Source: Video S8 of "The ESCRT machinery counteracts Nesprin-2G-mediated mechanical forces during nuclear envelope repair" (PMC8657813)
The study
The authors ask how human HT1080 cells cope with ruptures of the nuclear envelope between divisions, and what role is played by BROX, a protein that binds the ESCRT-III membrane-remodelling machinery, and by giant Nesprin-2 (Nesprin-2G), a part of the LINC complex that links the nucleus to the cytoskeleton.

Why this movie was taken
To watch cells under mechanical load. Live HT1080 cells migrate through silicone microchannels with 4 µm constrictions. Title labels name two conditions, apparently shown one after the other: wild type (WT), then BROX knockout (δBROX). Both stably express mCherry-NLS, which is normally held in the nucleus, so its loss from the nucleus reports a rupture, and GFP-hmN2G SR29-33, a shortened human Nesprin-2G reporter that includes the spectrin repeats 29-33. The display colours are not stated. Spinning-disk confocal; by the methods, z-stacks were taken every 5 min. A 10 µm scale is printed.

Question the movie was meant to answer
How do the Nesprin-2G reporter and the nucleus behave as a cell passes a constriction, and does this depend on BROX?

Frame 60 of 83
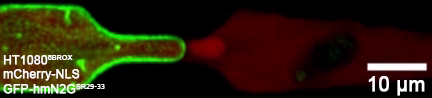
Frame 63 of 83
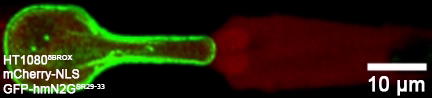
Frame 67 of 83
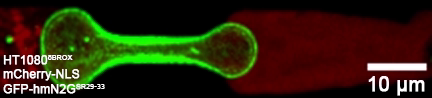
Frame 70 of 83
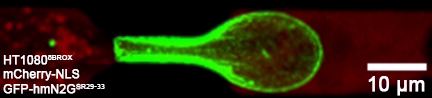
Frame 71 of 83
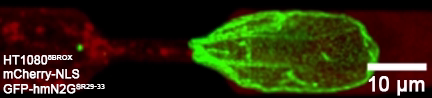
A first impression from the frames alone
Mini-nesprin builds up on the flanks after rupture, although the wound is at the tip. Seen: the neck rim is thin at frames 57-60, clearly thicker by 61-63 and saturates the display by 66-70, while the leading cap stays thin; the wild-type neck rim stays similar through its rupture (frames 16-21). The rise begins within about 10-15 min of the first rupture (between frames 58 and 59). Inference: losing BROX could let the linker accumulate where actin load or wall shear is highest, away from the hole, so BROX might limit linker load over a wide area. Feeding of a wide nucleus into the neck at the same time could equally stack membrane there.

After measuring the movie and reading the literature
Thick nuclear walls are carried into the neck
In one cell lacking BROX, the nuclear side walls in a narrow channel brighten mainly because parts of the nucleus that are already bright slide in from behind; the front part, which could be followed without display clipping, did not clearly brighten while it sat in the neck, and the cause of the brightness at the entrance is untested.

What cannot be settled comes first: without a neutral envelope marker or unclipped stacks, and with one nucleus per genotype, this movie cannot say why the envelope is bright or whether BROX matters.

When a nucleus is drawn through a narrow neck, its front goes first and its broad middle follows. The first reader saw neck walls thicken in the BROX-knockout cell after rupture, while the torn tip stayed thin. That sight is real: neck-wall signal about doubles between frames 57 and 69 and the cap stays level; clipped pixels go from 2 to 652; leakage shows ahead of the tip from frame 58. The wild-type neck is steadier.

The neck does not hold the same piece of nucleus throughout. Using distance behind the tip, supported by one mid-line speck, 4 of 4 unclipped positions in the front of this one nucleus stayed level for 25-35 minutes in the neck. Pieces further back arrived bright and then rose only a little, though clipping limits that view. Several pieces dimmed as they widened after the neck. So the lab-frame rise is largely a procession of brighter envelope into the neck.

Where that brightness comes from is less clear. Gathering of broad envelope at the entrance is my best account, at about 60%; converging grooves and later folds fit it. Several measurements do not. One stretch narrowed to less than half its width without gaining signal. Later arrivals were brighter at the same entrance width, from frame 61 on. With the interior subtracted, signal rose at 15 px and at 75-90 px. These leave room for true enrichment of the linker at the entrance, about 25%. Position and time are correlated in the regression, so its preference for position (R2 0.86 against 0.54) is only supporting.

The paper shows these same cells in Fig. 4H and reports more nesprin fibres at sites of compression in knockout cells, scored in 86 knockout and 101 wild-type cells. It also reports a higher reporter level after BROX depletion and, for one clone, more DNA; the clone in this movie is not stated. I found no wall measurement along the nucleus. None of 3 opened movies can repeat the test. Load-linked nesprin-2 accumulation is known in other settings, and two primary papers could not be read.

What remains is a caution: brightness in a constriction should be followed on the moving nucleus and set against a neutral marker.

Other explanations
1. Active mini-nesprin enrichment at the neck or its entrance, under actin load and released when BROX is absent (about 25% as the main cause; it could add to feeding). For: later arrivals are brighter at equal entrance width, from frame 61, after the rupture; small positive slopes at 75-120 px; interior-subtracted rises; the paper finds a higher reporter level after BROX depletion and fibres at compression sites in more KO cells (n = 86) than WT cells (n = 101). Against: 4 of 4 unclipped front positions do not rise by the main measure although they lie in the same neck after rupture. Loss of clipped pixels in frames 71-72 could mean unfolding, load release or a change of focal plane, since thresholded green signal rises from 955 to 1165 at frame 71; it does not decide.
2. Rupture triggers build-up all along the neck (about 7%). For: timing in the lab frame, and the entrance change from frame 61. Against: the front wall does not follow. Whether the first small rise (57 to 58) came before rupture cannot be resolved at 5 min.
3. Pre-existing difference along the nucleus, or between clones (about 5% for the rise itself; a plausible contributor to the KO/WT difference). The paper says clone C1 has higher DNA content; the clone in this movie is not stated and nuclear volume was not measured.
4. Clipping, focus or contrast (about 3% as the whole effect). The cap and front wall do not rise in the same frames, which argues against a global gain change.

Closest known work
Nearest: PMC8657813 (source, opened): same cells and same general result, more nesprin at compressed sites without BROX. Left over: following wall signal along one nucleus, which is a qualification and not a new phenomenon.
PMC12528419 (opened in passages): Sun1/2-Nesprin-2 accumulates at the base of chromatin bridges under nuclear tension; same idea of load-linked enrichment, different site and setting.
PMC12867410 (review, opened in passages): nesprin-2 redistributes to the leading edge of confined nuclei; excess lamina area appears as wrinkles and smooths when the nucleus narrows at constant volume. Here the flanks, not the tip, are bright.
PMC13650492 (opened in passages): reversible wrinkles as passive geometric folding; no channel, no nesprin.
PMC9376816 (opened in passages): drop-like nucleus with lamin surface tension around posts; general mechanics only.
PMC7332974 (Davidson 2020) and PMC12256870 (Bos 2025), on nesprin-2 at the nuclear front in confined migration: tried, not readable. They may be closer than any of these.

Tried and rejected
Steady growth in place along the whole neck: not supported in the unclipped front by the main measure (4 of 4 positions); untestable further back because of clipping; the interior-subtracted measure is mixed. Width alone as predictor of brightness: came out against. Saturation as the sole cause: rejected, since the cap and front wall stay level. Thresholded green total was not used to separate gain from redistribution, because much of the nucleus is outside the frame or under the label early on. Late WT cap values (frames 24-28) failed at the search limit and were not used. A check failed on an import. Movies mmc3, mmc4 and mmc6 carry no usable rim marker.

